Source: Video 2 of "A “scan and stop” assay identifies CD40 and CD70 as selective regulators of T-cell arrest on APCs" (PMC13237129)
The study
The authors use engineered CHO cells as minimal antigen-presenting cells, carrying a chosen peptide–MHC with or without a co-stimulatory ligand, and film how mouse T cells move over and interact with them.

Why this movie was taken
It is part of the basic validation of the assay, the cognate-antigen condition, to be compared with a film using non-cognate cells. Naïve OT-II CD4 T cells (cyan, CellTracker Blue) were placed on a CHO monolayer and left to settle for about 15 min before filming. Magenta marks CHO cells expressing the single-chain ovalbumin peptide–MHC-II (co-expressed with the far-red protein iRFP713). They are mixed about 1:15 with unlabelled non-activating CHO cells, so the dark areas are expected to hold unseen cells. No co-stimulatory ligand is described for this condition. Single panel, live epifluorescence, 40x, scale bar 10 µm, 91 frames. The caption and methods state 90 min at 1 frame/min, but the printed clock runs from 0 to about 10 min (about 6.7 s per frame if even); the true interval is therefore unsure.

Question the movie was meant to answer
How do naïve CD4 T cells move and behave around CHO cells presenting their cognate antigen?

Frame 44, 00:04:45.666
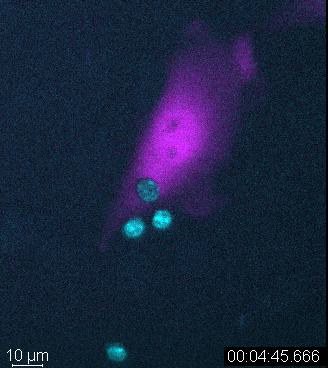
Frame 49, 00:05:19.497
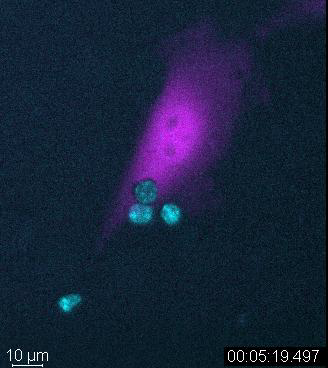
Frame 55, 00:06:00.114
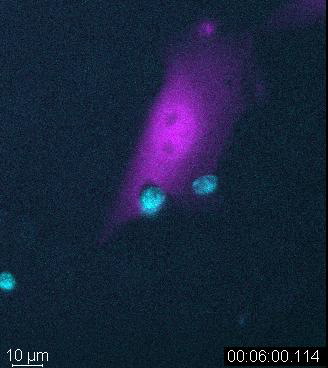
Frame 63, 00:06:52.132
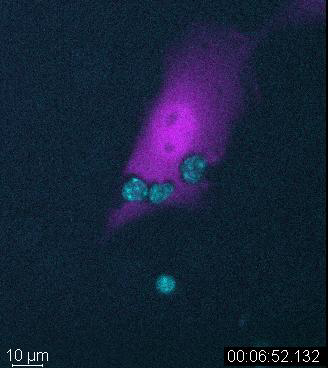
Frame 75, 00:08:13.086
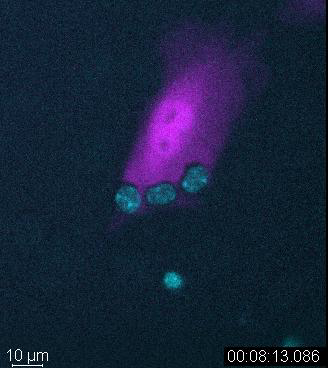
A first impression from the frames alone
T cells switch abruptly from riding over the presenting cell to displacing its cytoplasm, probably by burrowing beneath or deep into it. Frames: at 55-57 both later T cells are bright and somewhat blurred, and iRFP713 shows through them. By 60-63 they are broad, dim and sharply textured, and sit in dark gaps in iRFP713. Known: in widefield imaging, fluorescence from a layer above or below still adds up, so a dark gap means CHO cytoplasm has been moved out of most of the thickness. Inference: gaining focus while opening a gap suggests the T cells move down toward the substrate, wedging under the margin or through a pocket, instead of forming a flat contact on top. The background describes contact and movement, not this step. If T cells slip under presenting cells, dwell time in this assay would partly measure burrowing, not just synapse stability.

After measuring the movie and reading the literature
T cells push presenting-cell cytoplasm aside
Two T cells on one antigen-bearing cell change within a few minutes from compact and bright to dimmer while a hole opens in that cell's cytoplasm; the authors already describe such deep pushing, and the movie cannot show whether the T cells go underneath.

When a T cell meets a cell carrying its antigen it stops. Here it also moves the other cell's contents aside. Depth and antigen dependence, which the 'burrowing' claim needs, cannot be tested with these files; everything below comes from one CHO cell.

All three T cells that settled on it sit in holes in its iRFP. Two of the three make an abrupt switch. At the spot the flank T cell comes to occupy, cytoplasm signal is steady at about 40 through frame 58, falls to 10 by frame 62, and recovers to 47 by frame 67 as the T cell moves off. Its area grows about 1.5-fold while it dims. At the second arrival's site the signal falls from about 70 to 11, and its peak brightness drops from 163 to 99 between frames 60 and 62. In both, cytoplasm leaves one to three frames before the labelled body enters. An unlabelled leading part of the T cell would explain that; so would local retraction of the CHO cell. Masking by the overlay, a focus jump and a splice were excluded.

Several measurements cut against the first reader's picture. The first T cell entered without broadening or dimming. The flank cell had lost about a third of its peak brightness before any hole appeared, and its gain in sharpness did not last. The hole under the stacked pair at frames 55-57 belonged to the first T cell.

Missing cytoplasm argues against a flat contact on top. It fits deep invagination best; passage wholly beneath the margin stays at about one in four, since T cells under endothelium also broaden and slow but intact cytoplasm above should have kept its glow. One confocal conjugate in Video 3 shows a notch closing to a ring-like hole. Video 1 shows no holes but had no overlapping T cells.

The source paper reports the phenomenon: deep pushing in more than half of conjugates (Fig 5). Its review file shows iRFP gaps made by untransduced, activated OT-II cells with CD40. What remains is the onset in two naive cells without added co-stimulation, plus the caveat that the assay's 2D overlap score ignores depth.

Two practical points: Figure 1C prints this field at 12-90 min, so one frame is one minute; and it labels the field MHC-I with naive CD8 cells, against the CD4 caption. The T-cell type is therefore uncertain.

Verdict: a sound observation of something already in the source; burrowing beneath is unproven.

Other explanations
1) T cell slips wholly beneath the CHO margin (first reader's version), about 25%. For: entry near margins, 1.5-fold larger area in 1 cell; T cells under endothelium also have larger area and move more slowly. Against: about 75% of iRFP is missing at the site, so little intact cytoplasm can lie above; first cell did not broaden; sharpness gain did not hold at 64-65.
2) CHO retracts by itself and T cells drop into the space, about 7%. For: iRFP falls before cyan arrives and the CHO process reshapes at 59-62. Against: holes follow T-cell outlines and the flank site refills when the T cell leaves. Pocket-first order does not separate this from an unlabelled T-cell protrusion.
3) Flat spreading on top, about 2%. Against: additive overlay would keep iRFP.
4) Overlay, focus or splice artefact, about 1%: checks.

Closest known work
PMC13237129 (source, opened) is nearest: same phenomenon and assay, in pre-activated OT-II cells on CD40-bearing CHO. Left as new: only the onset in naive cells without added co-stimulation (2 events, one CHO cell), with iRFP loss 1-3 min ahead of the labelled body.
PMC5810271 (opened): T cells go from on top to under endothelium, proved by interference reflection; larger area and slower underneath. Differs in cell type, junctional route and proof of depth.
PMC4657048 (review, opened): invadosome-like protrusions indent endothelium 0.2-1 um, several um before breaching; far smaller than a whole T cell.
PMC6599028 (search opening only): protrusive forces at immune synapses.

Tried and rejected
Overlay masking: free T cells do not lower red. Focus jump or splice: no step. Core/ring ratio as sole proof: confounded by motion, replaced by fixed spots. One 'control' spot (178,172) was later occupied by a T cell (64-66) and serves as a third local loss, 86 to 19, not as a control. Antigen dependence from Video 1: no overlap events. Literal 6.7 s interval: implies about 14 um/min against the paper's 0.03-0.05 um/s. Six literature searches found no closer case outside endothelium.

